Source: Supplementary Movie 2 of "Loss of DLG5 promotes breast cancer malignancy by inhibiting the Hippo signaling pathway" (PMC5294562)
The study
The authors lower DLG5 with lentiviral shRNA in human breast epithelial (MCF10A) and breast cancer (MCF7) cells, or overexpress it in MDA-MB-231 cells, and compare each with negative control (NC) cells for growth, polarity, movement and Hippo signalling.

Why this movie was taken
It is one of two live-imaging movies, apparently one of MCF7 NC cells and one of MCF7-shDLG5 (knockdown) cells. The caption gives only the movie number and the frames carry no condition label, so which of the two this is remains unsure. It is a single panel of cultured cells in greyscale transmitted light (it looks like phase contrast), with no fluorescent marker. The printed text is flipped upside down. The clock runs from 0 to 2 days (48 h), 11 to 13 November 2013; about 97 distinct frames, so roughly 30 min apart. Scale bar 100 µm (top right).

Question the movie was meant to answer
How do the number, coverage and movement of the cells in this culture change over two days, for comparison with the other condition?

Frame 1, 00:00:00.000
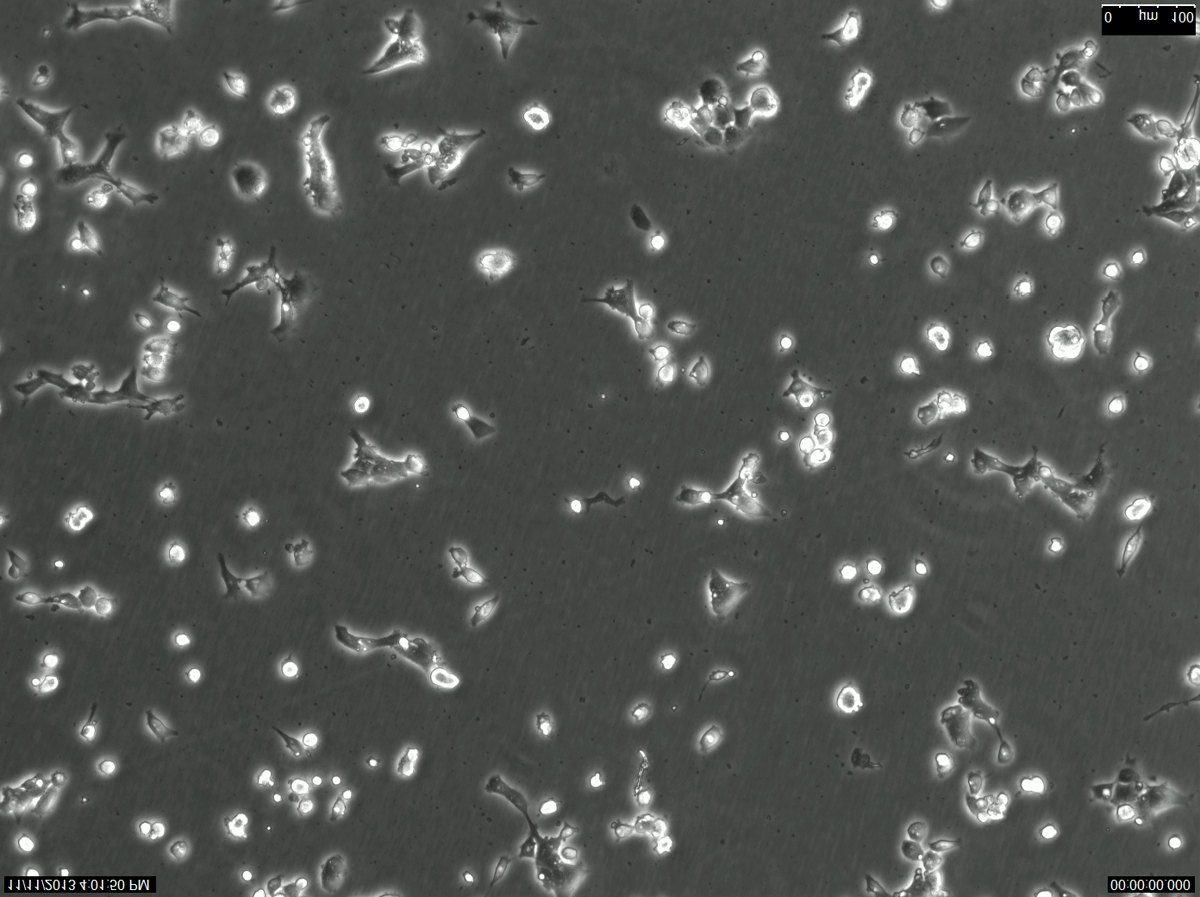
These are cultured human breast cells, probably the MCF7 carcinoma line, with either normal or shRNA-lowered DLG5; the frame does not say which. MCF7 cells keep much of their epithelial character: integrins anchor them to the dish, actin-driven lamellipodia spread them, and E-cadherin junctions hold neighbours together in islands. DLG5 is a membrane-associated scaffold linked to polarity and junctions, and the study asks whether losing it alters Hippo signalling, which normally restrains YAP/TAZ-driven growth as cells become crowded. Over two days, cell number, coverage and movement should be the readouts.

At the start the culture is sparse and only partly attached, so most cells have open substrate around them and little contact to restrain them. Many cells are still compact and rounded, which makes them bright with strong halos in phase contrast, while others have flattened into darker, angular bodies with protrusions, singly or joined in short chains and small islands. The mix suggests a recent seeding, with incompletely separated clumps among single cells. Some round cells may instead be dividing, and the smallest bright bodies may be dying cells or fragments; one frame cannot separate these. Whether the round cells spread, divide or detach will show how much of this population is viable.

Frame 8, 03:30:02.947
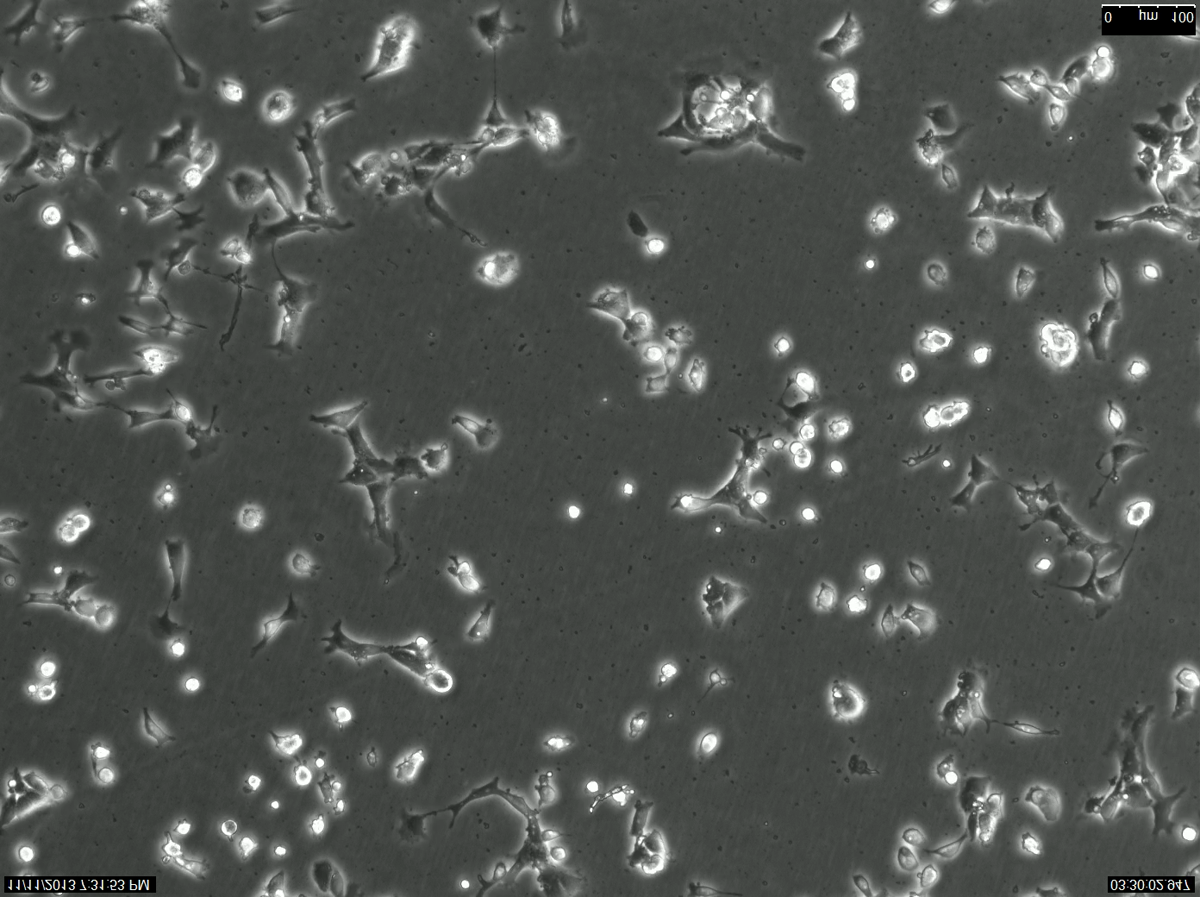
The attached cells are pulling themselves across the open dish, and the islands are being remodelled faster than they grow. In the triangular island left of centre, cells push out protrusions on several sides over about three hours, turning it into a branched cluster; one arm reaches a round cell above it, which is no longer separate. The long cord near the left edge thins and breaks into smaller groups, so its junctions evidently hold only loosely against the pull of its own cells. Actin-driven protrusion with myosin contraction probably drives both changes, and the concave edges of the upper-right island suggest tension between anchored corners.

A few round cells have flattened and elongated, so they were viable and still attaching. Many others stay round and nearly stationary for 3.5 h, longer than mitosis usually takes, so most are probably poorly attached or dying rather than dividing. Coverage rises modestly, mainly through spreading; I cannot identify a clear division.

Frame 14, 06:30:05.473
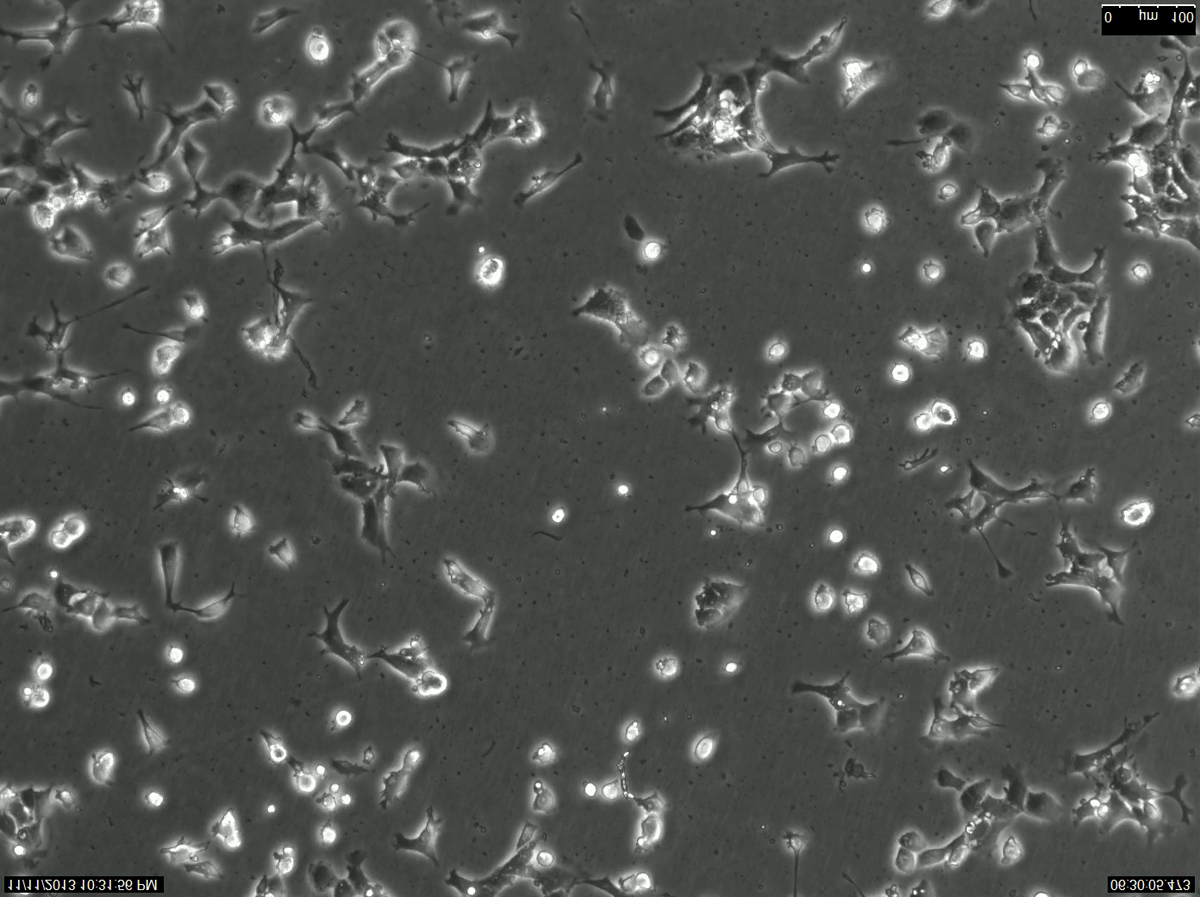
Late-attaching clumps are now opening onto the dish, so adhesion is overtaking cohesion within them. The compact aggregate below the upper-right island stays bundled for the first hour, then flattens within about another hour into a sheet of distinguishable cells and joins a protrusion reaching down from that island. Integrin engagement and actin-driven spreading probably pull its cells outward, while junctions hold them together. The large clump at upper centre also extends arms around a core that remains piled up.

Junctions form and fail together: the upper-left strands merge into a broader network, while the cord at right splits into two clusters, one of which links to a neighbouring cell. So far contacts seem to reorganise movement rather than stop it.

A rounded body at lower right also spreads into a star shape, so prolonged rounding can mean delayed attachment; my earlier view that most such cells were failing was too strong. One cell at left briefly rounds up, but I cannot resolve two daughters, so the rising coverage still reflects mainly spreading.

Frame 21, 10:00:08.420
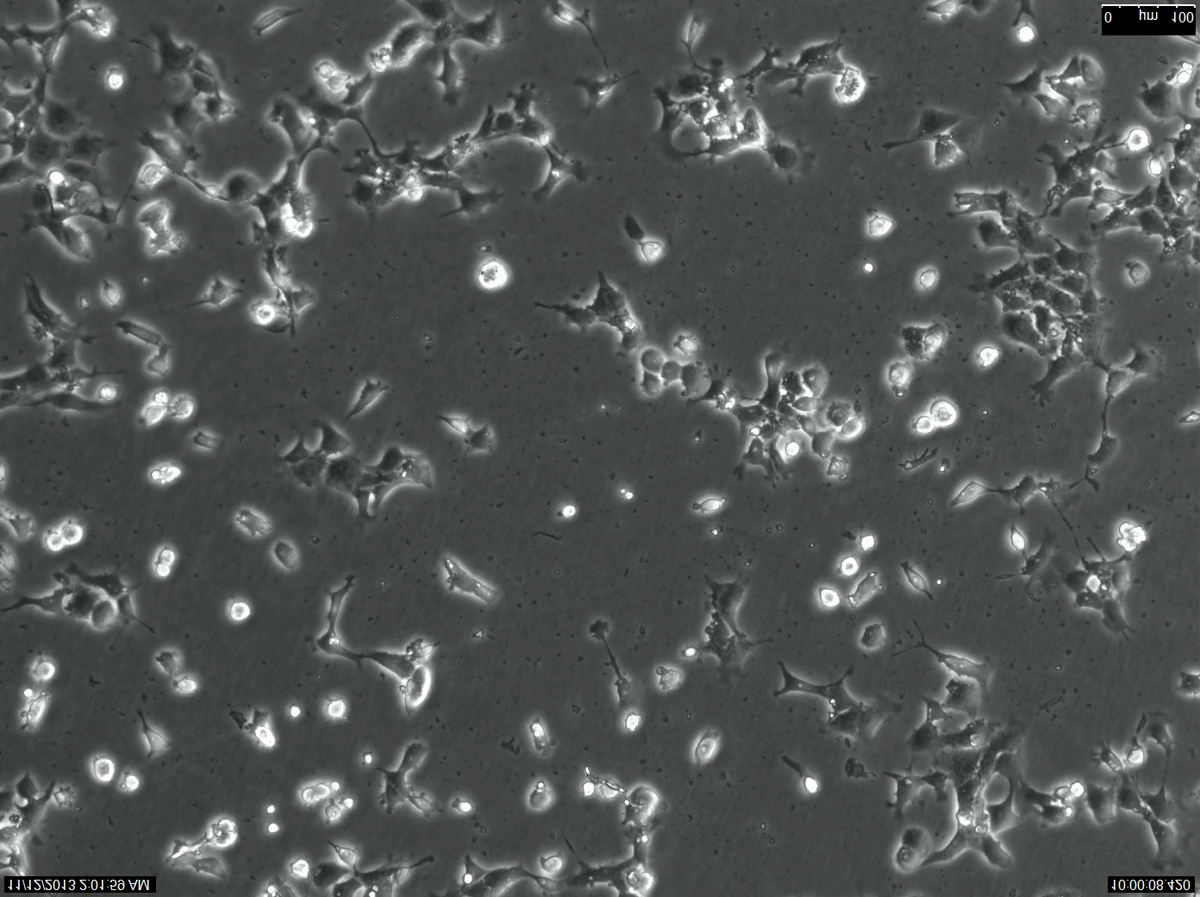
Neighbouring islands are now fusing, because motile cells keep meeting and some of the contacts hold. Toward the lower right, a spindle-shaped cell reaches a small cluster within the first half hour or so and stays attached. That cluster then joins the group below it, building one large branched island by about 9 h. Cadherin-type junctions probably stabilise such contacts while protrusions and actomyosin contraction draw the cells together.

The same pulling also reshapes and breaks groups. In the central cluster, the outlying cells retract along their narrow neck over about two hours and pack against the rounded group, which then puts out new protrusions. Farther right, a cell chain extends from the upper-right sheet toward a neighbouring group, whose own bridge thins while its cells partly disperse.

The compact clump below centre spreads late, between about 8 and 10 h, so attachment is still continuing. Many isolated round cells barely move, and wide gaps remain. I still cannot resolve a division, so consolidation and spreading, rather than proliferation, explain most of what is visible.

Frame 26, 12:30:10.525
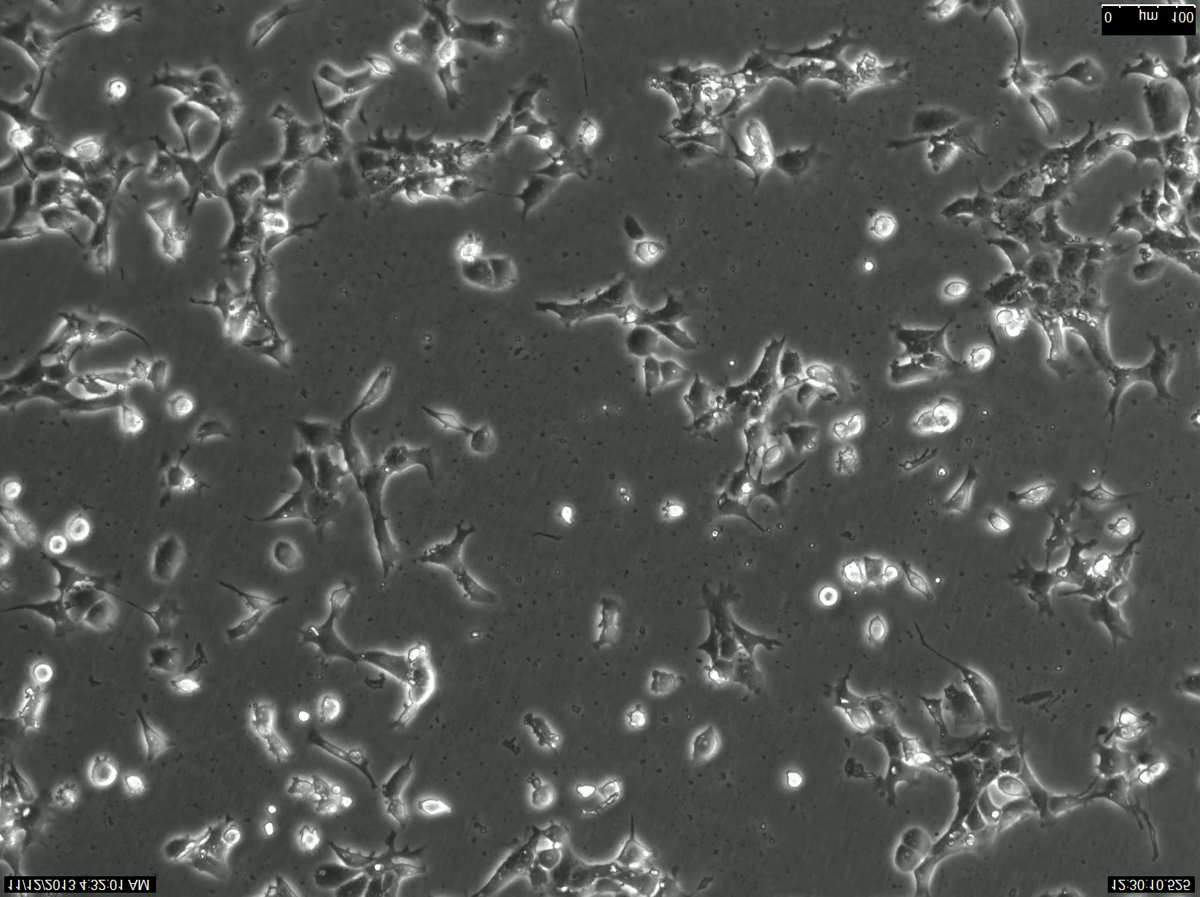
The culture is still exchanging contacts, with cells pulling on whichever neighbour or patch of dish holds best. Above the large lower-right island, a small star-shaped group sends a thin process to a cluster on its left at about 11 h. That link is lost within the next half hour or so; the left cluster briefly bunches up and respreads, while the star-shaped group joins the large island by about 12 h. Farther right, the thin bridge from the upper-right sheet also fails, and its cells draw back toward the sheet. Actomyosin tension probably breaks the slender links, while broader contacts survive.

In the centre, piled and rounded cells loosen into elongated, spread cells from about 11.5 h, and a spindle-shaped cell joins the left-centre island. Above centre, an isolated bright round body flattens and ends as two adjoining flat cells beside a round one. This is a possible division, but a spreading clump would look similar. Spreading therefore still explains most of the coverage gain.

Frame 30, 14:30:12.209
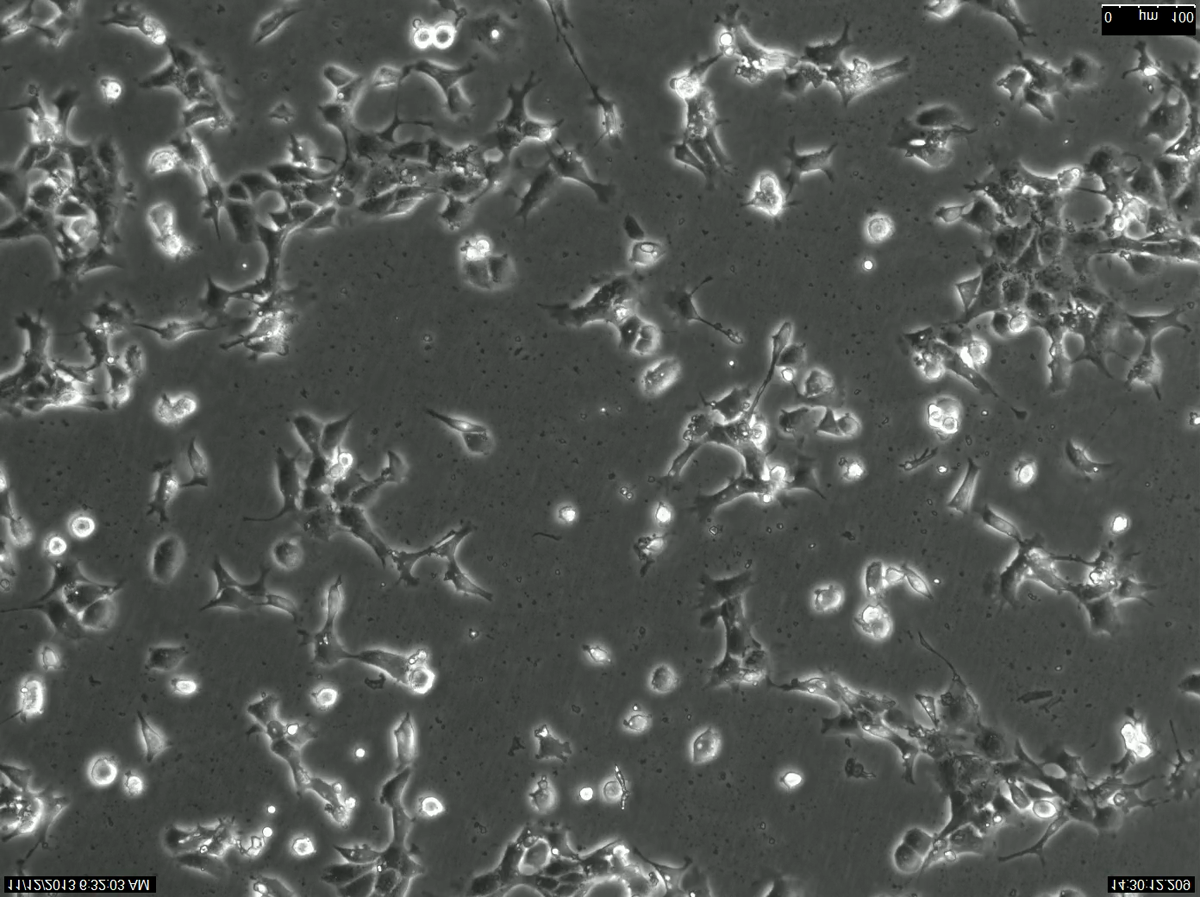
The islands are linking into a network, and the first plausible signs of division appear. At the upper left, the piled, crowded group opens into flat, polygonal cells continuous with the neighbouring strand, so spreading and junction formation are proceeding together. By about 14 h a cell from that strand's lower end stretches toward the left-edge island, nearly bridging the gap. The left-centre island gains contact with the star-shaped cell beside it, and the lower-right cluster that lost its link near 11 h reaches the large island again. Contact failure is therefore reversible: motile cells keep probing and reconnecting.

Two cells in the left-centre island round up abruptly near 13.5 h; one flattens again within an hour. That speed, in cells already spread, fits mitotic rounding better than poor attachment, although detachment remains possible. At the top, an irregular bright body beside a spread cell gives way to two rounded bodies by 14 h and an equal pair by 14.5 h. They may be new daughters, but two neighbours rounding together would look the same. Proliferation may now contribute, but spreading still accounts for most added coverage.

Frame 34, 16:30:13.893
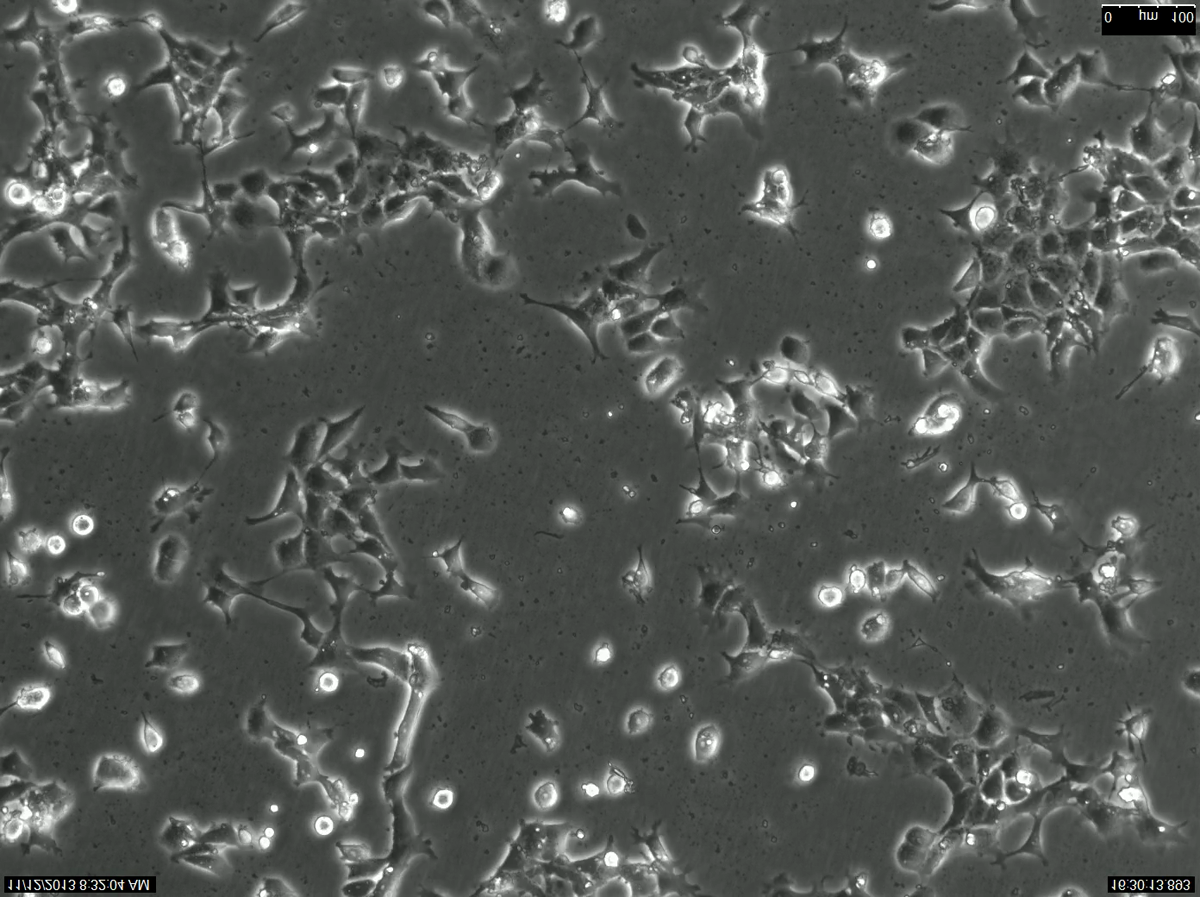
Cells are now consolidating into broader sheets, drawing thin arms into the group rather than simply extending them. In the left-centre island, branches fill in to form a patch of closely apposed cells; it loses its star-shaped neighbour but gains a chain below, which links to the long cord reaching the bottom edge. The two central clusters merge within about an hour, and cells of the large lower-right island pack from its arm into the main body. Cells of the upper-right sheet become more polygonal, as gaps narrow. Junctional adhesion plus actomyosin tension probably drives this compaction. Tension still breaks weak links: the top-centre chain separates into two groups.

The equal pair at the top is replaced by flat cells, consistent with daughters respreading, though I cannot trace each one. Right of centre, two round cells meet, then part, so paired round cells alone do not prove division. Proliferation therefore remains a minor visible contribution.

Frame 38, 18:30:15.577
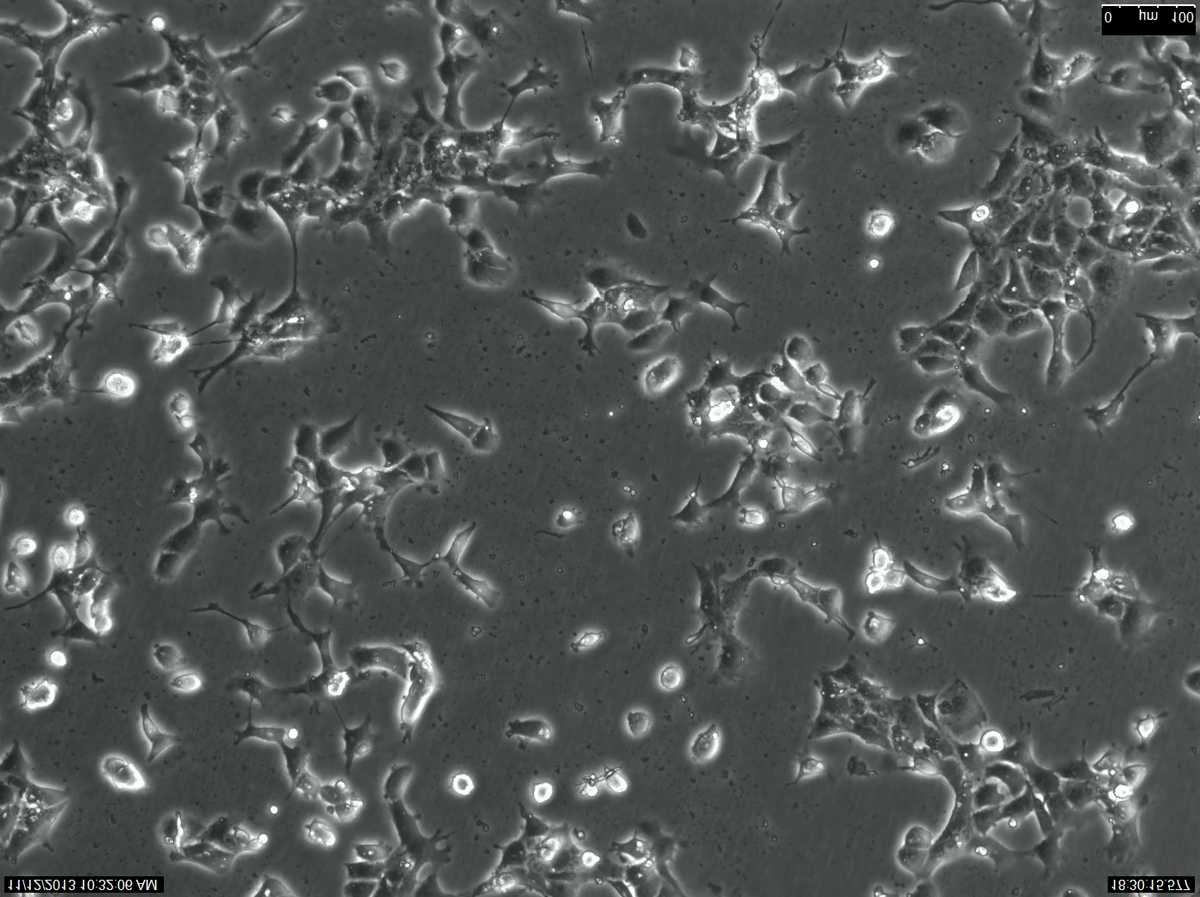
Contraction now outpaces the consolidation seen earlier, and several bridges fail as cells gather into separate groups. The long cord reaching the bottom edge narrows to a thread by 17 h and parts by about 18 h. Its upper end recoils into a shorter hook, as expected if its cells were under actomyosin tension, while the cell at the lower end stays elongated and spread, so its adhesions to the dish hold. The large lower-right island loses its upper arm, while the elongated group to its upper right pulls away from its neighbour on the right, leaving a thin process, and joins the small cells on its left by 18.5 h. The compact patch in the left-centre island reopens into branches, so that consolidation was temporary, though one strand now reaches the spindle-shaped cells beside it.

Right of centre, a round cell becomes an equal doublet by 17 h and spreads as flat cells within an hour, probably a completed division. A cell in the large lower-right island rounds up abruptly at 18.5 h, possibly entering mitosis. Coverage still creeps up, from about 41 to 43% of the field, so the contraction moves cells without shrinking the covered area.

